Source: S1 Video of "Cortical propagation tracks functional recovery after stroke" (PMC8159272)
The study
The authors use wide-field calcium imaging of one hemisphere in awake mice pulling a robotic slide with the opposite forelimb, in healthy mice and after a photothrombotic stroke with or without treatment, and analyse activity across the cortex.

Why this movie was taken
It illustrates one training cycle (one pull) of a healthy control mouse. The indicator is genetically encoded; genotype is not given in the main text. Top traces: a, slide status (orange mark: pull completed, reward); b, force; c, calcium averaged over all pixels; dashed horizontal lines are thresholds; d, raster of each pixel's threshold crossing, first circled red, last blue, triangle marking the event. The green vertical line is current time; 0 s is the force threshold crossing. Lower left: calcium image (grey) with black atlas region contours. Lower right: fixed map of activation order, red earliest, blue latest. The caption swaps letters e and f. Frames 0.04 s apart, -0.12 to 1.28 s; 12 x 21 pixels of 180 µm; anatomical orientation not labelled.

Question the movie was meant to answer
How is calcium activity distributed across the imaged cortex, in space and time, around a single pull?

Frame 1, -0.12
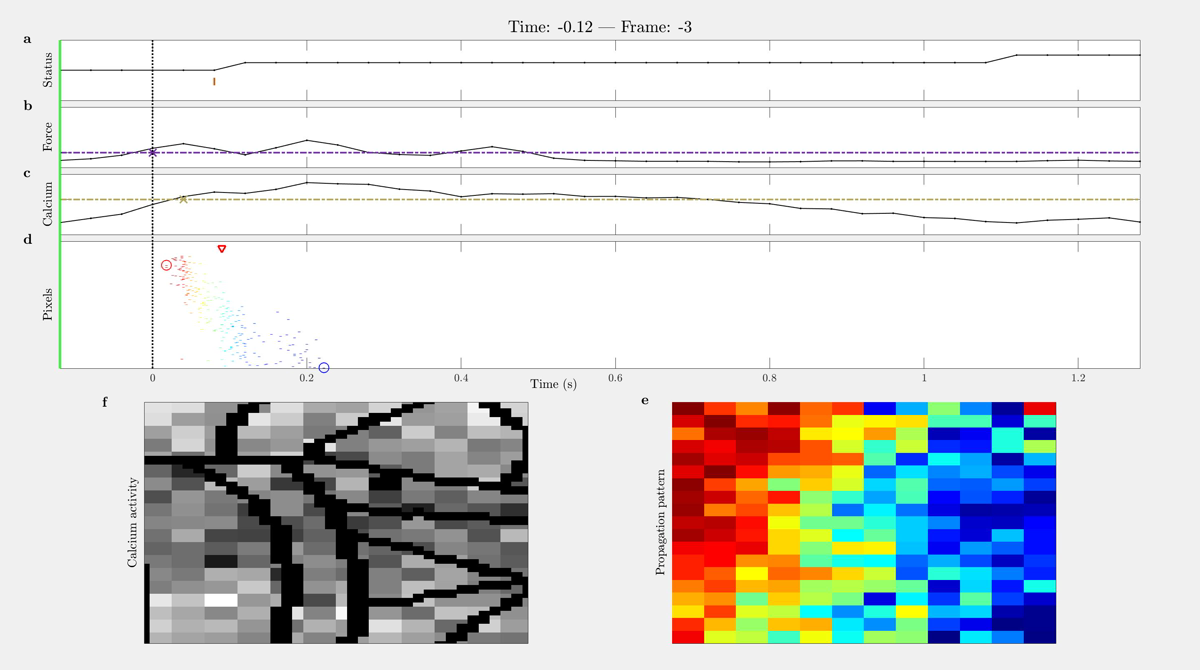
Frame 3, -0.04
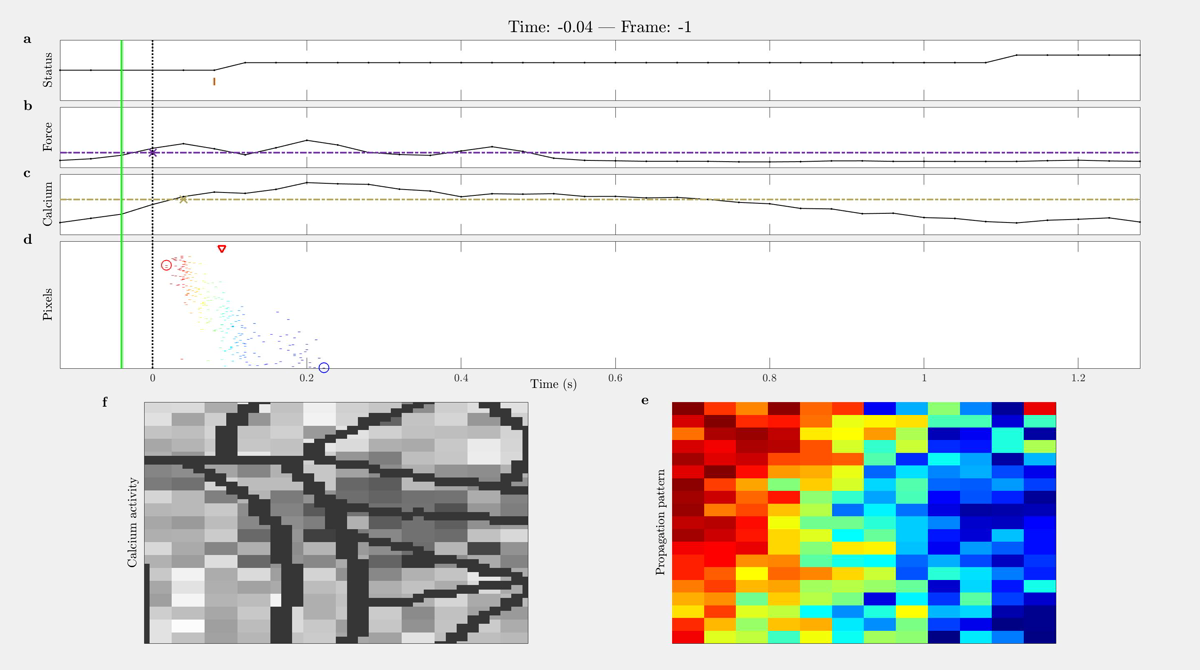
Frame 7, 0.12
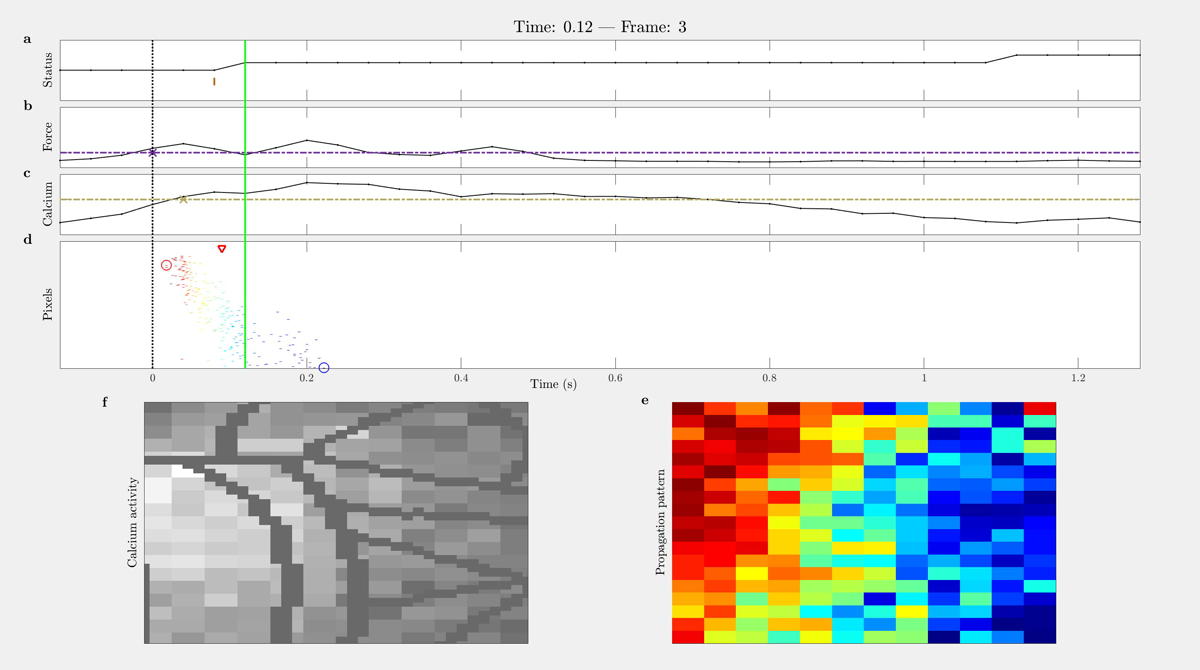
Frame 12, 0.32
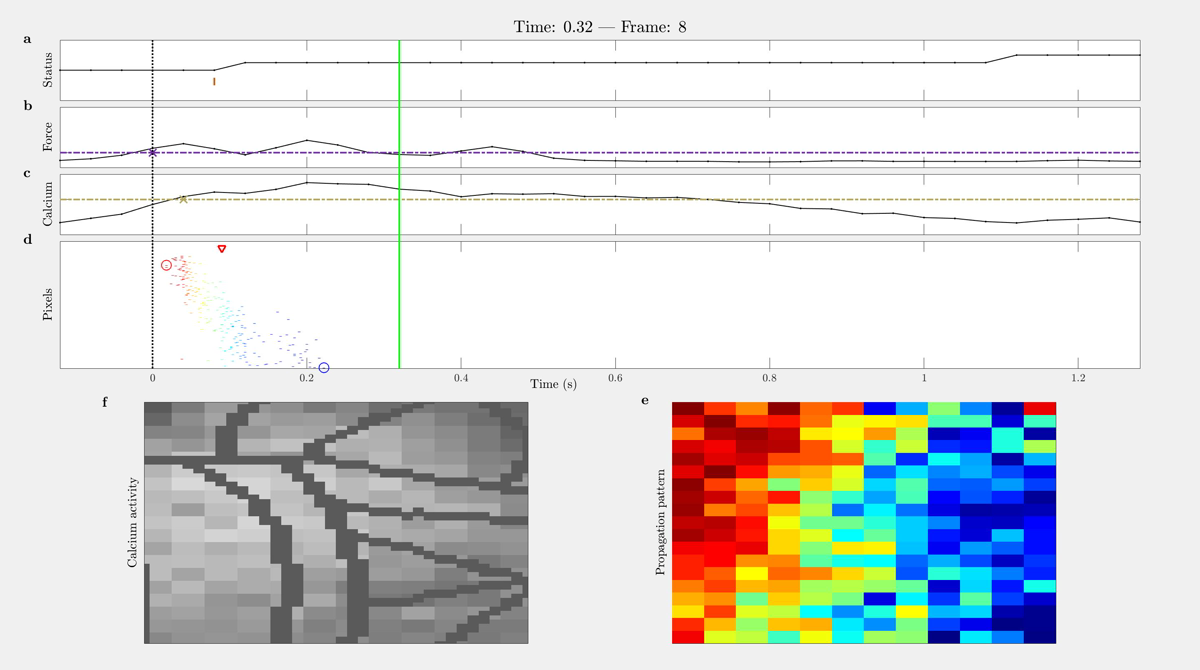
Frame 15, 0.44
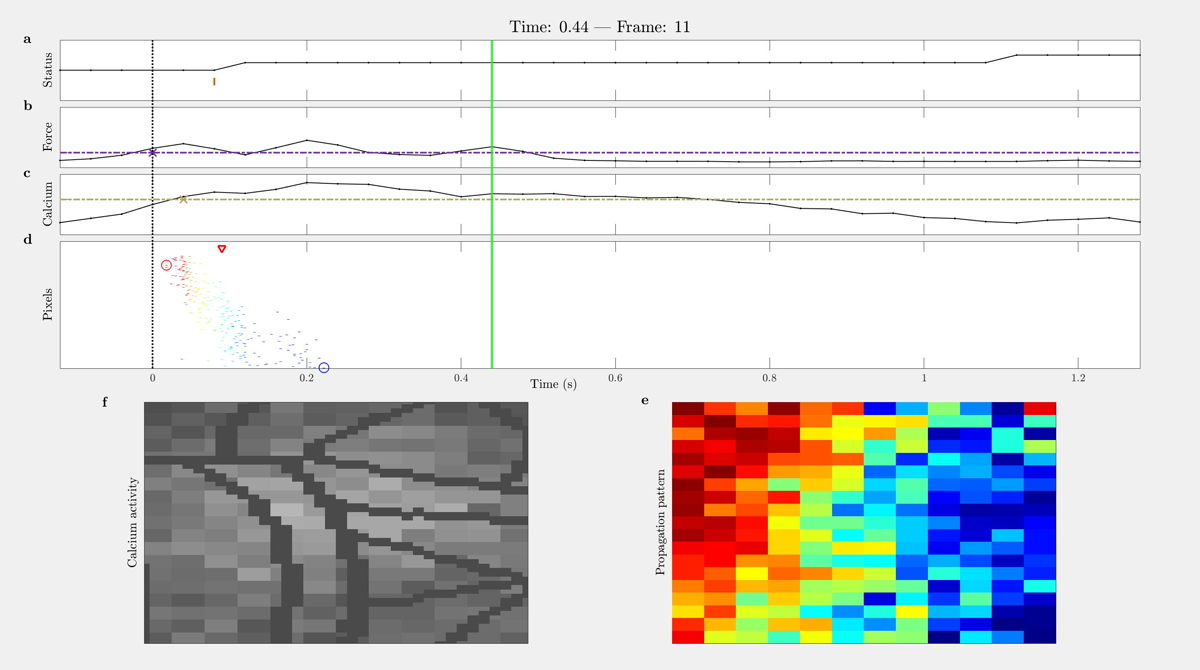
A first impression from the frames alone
Medial motor cortex crosses threshold early although its response is small and brief. The activation map places the anterior-medial corner among the earliest pixels. In the calcium image, however, this corner is among the dimmer pixels from about 0.16 to 0.32 s, and the medial motor area keeps only about a third of its peak by 0.44 s. The notes argue that larger responses cross a common threshold sooner, which would explain much of the medial-to-lateral order. This area does not fit that argument, because it is early without being large. Motor neurons may therefore start truly earlier, with a short burst, while retrosplenial pixels may look early because they respond strongly. One gradient could then contain two mechanisms. A higher pre-pull level or a pixel-specific threshold could also produce the early crossing.

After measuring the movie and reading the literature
Early medial motor cortex: real strip, doubtful corner
In this single mouse pull, the motor cortex near the midline crosses threshold about as early as its stronger neighbour behind it, but the extreme corner pixel that made this striking probably never fired and seems to be coloured "earliest" by default, and the movie does not show two different mechanisms.

What cannot be tested comes first: this is one pull, one mouse and one movie, without spikes, raw traces or a haemodynamic control. Causes stay open.

When the mouse pulls, a midline strip lights first and lateral cortex follows. The first reader noticed that the front of the strip, medial motor cortex, is early yet weak, and proposed that it truly starts earlier while retrosplenial cortex is early because its response is large.

The most striking part is unsafe. The corner pixel is dark red, "earliest", in the movie, but the published map of this event leaves it blank. It has the lowest maximum and lowest global correlation of 228 pixels and sinks to the darkest value during the pull. Isolated crossings are discarded in the analysis. I infer a fill colour; a marginal crossing is not excluded.

The other eleven motor pixels are early: 11 of 11 cross before all 36 lateral pixels, and 4 of 11 before the retrosplenial median. All 11 are weaker than the weakest of 12 retrosplenial pixels, but only 6 fall below the field median. "Brief" is shared: about half the response is left near 0.44 s in both areas, against 0.96 laterally.

The two-mechanism reading is not supported. With amplitude scaled out, 12 of 12 retrosplenial pixels still reach half rise before the lateral median, so size alone does not make them early. Motor pixels start higher before the pull in 10 of 11, which helps a smaller response reach threshold in time. No lower motor threshold is needed: crossing values agree (34.2, 33.8) once the raster is moved 35 ms earlier, a shift recovered without using either area.

Some measurements go against me. Motor leads retrosplenial by 4 to 12 ms at 30% and 50% of own rise, nominally significant in two of six comparisons, though not at 80%. Without the shift the crossing values differ (41, 50), and I know no documented reason for the shift. A lead below one 40 ms frame, resting on the worst calibrated frames, does not establish an earlier motor start; it does not exclude one.

Amplitude also does not explain the main gradient here: matched pixels cross at 39 ms in motor, 48 ms in posterior medial and 110 ms in lateral cortex.

The source paper plots the early strip and dim front (Fig 1C-D) and describes medial-to-lateral propagation. Figs 4-6 and S2 Appendix add no regional amplitude or latency. What is left is one doubtful corner cell and a modest within-event comparison.

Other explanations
Two mechanisms (motor truly earlier, retrosplenial early through amplitude): the retrosplenial half does badly, because on self-scaled half rise 12 of 12 retrosplenial pixels still precede the lateral median. A small motor lead at early rise remains possible. About 15%.
Early only because baseline is nearer threshold: contributes (10 of 11 start higher). Alone it does not explain the lead over lateral cortex: self-scaled half rise precedes the lateral median in 11 of 11, and matched on pre-pull level and amplitude motor crosses a median 20 ms before its matches (11 of 11), though those matches are spatially mixed. As main cause about 20%.
Pixel-specific lower threshold: not needed after the shift; without the shift it would be. Methods: mean + 1.7 SD of each z-scored, detrended trace. About 10%.
Larger response crosses sooner, whole map: incomplete. Crossing time correlates with peak (rho -0.56), but amplitude-matched pixels cross at 39 (9 motor), 48 (14 posterior medial) and 110 ms (57 lateral); column raises rank-model R2 from 0.58 to 0.76.
Blood volume, vessel or window edge at the corner: cannot be excluded; single 505 nm excitation, no haemodynamic correction in the Methods read.

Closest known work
Nearest: PMC8159272 (opened; source), same event and map, mediolateral propagation stated. Differs: no amplitude-latency check, no MOs/retrosplenial comparison. Its ref 20 (not opened, not found by search) is cited there for radial spread from retrosplenial cortex in naive mice. PMC13313688 (opened in passages): tone-evoked wide-field activity passes from auditory cortex to RSC, then to medial secondary motor cortex, with direct RSC-to-motor projections; different task, no pull. PMC9671502 (opened in passages): lever pull, limb and motor cortex most predictive before movement; no midline order. PMC10120783 (abstract opening only): M2 more engaged in internally driven locomotion. Left as new: only the doubtful corner cell and the within-event amplitude and pre-pull comparison, in one pull.

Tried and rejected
First reading of the mean trace caught panel borders; redone in a check. Half-rise with frames 1-2 as baseline was poorly calibrated; repeated with late-frame and frame-3 baselines. Raster too dense to separate marks (68 blobs), so rank was converted to time through the raster's ink distribution. Unshifted implied thresholds fall with crossing time (rho -0.81); kept as evidence against me. Shift refitted with both test areas left out: again -35 ms. Positive control: the same measures find the obvious medial-lateral gradient and the sustained lateral response. Searches for the cited cortex-wide learning papers found nothing.

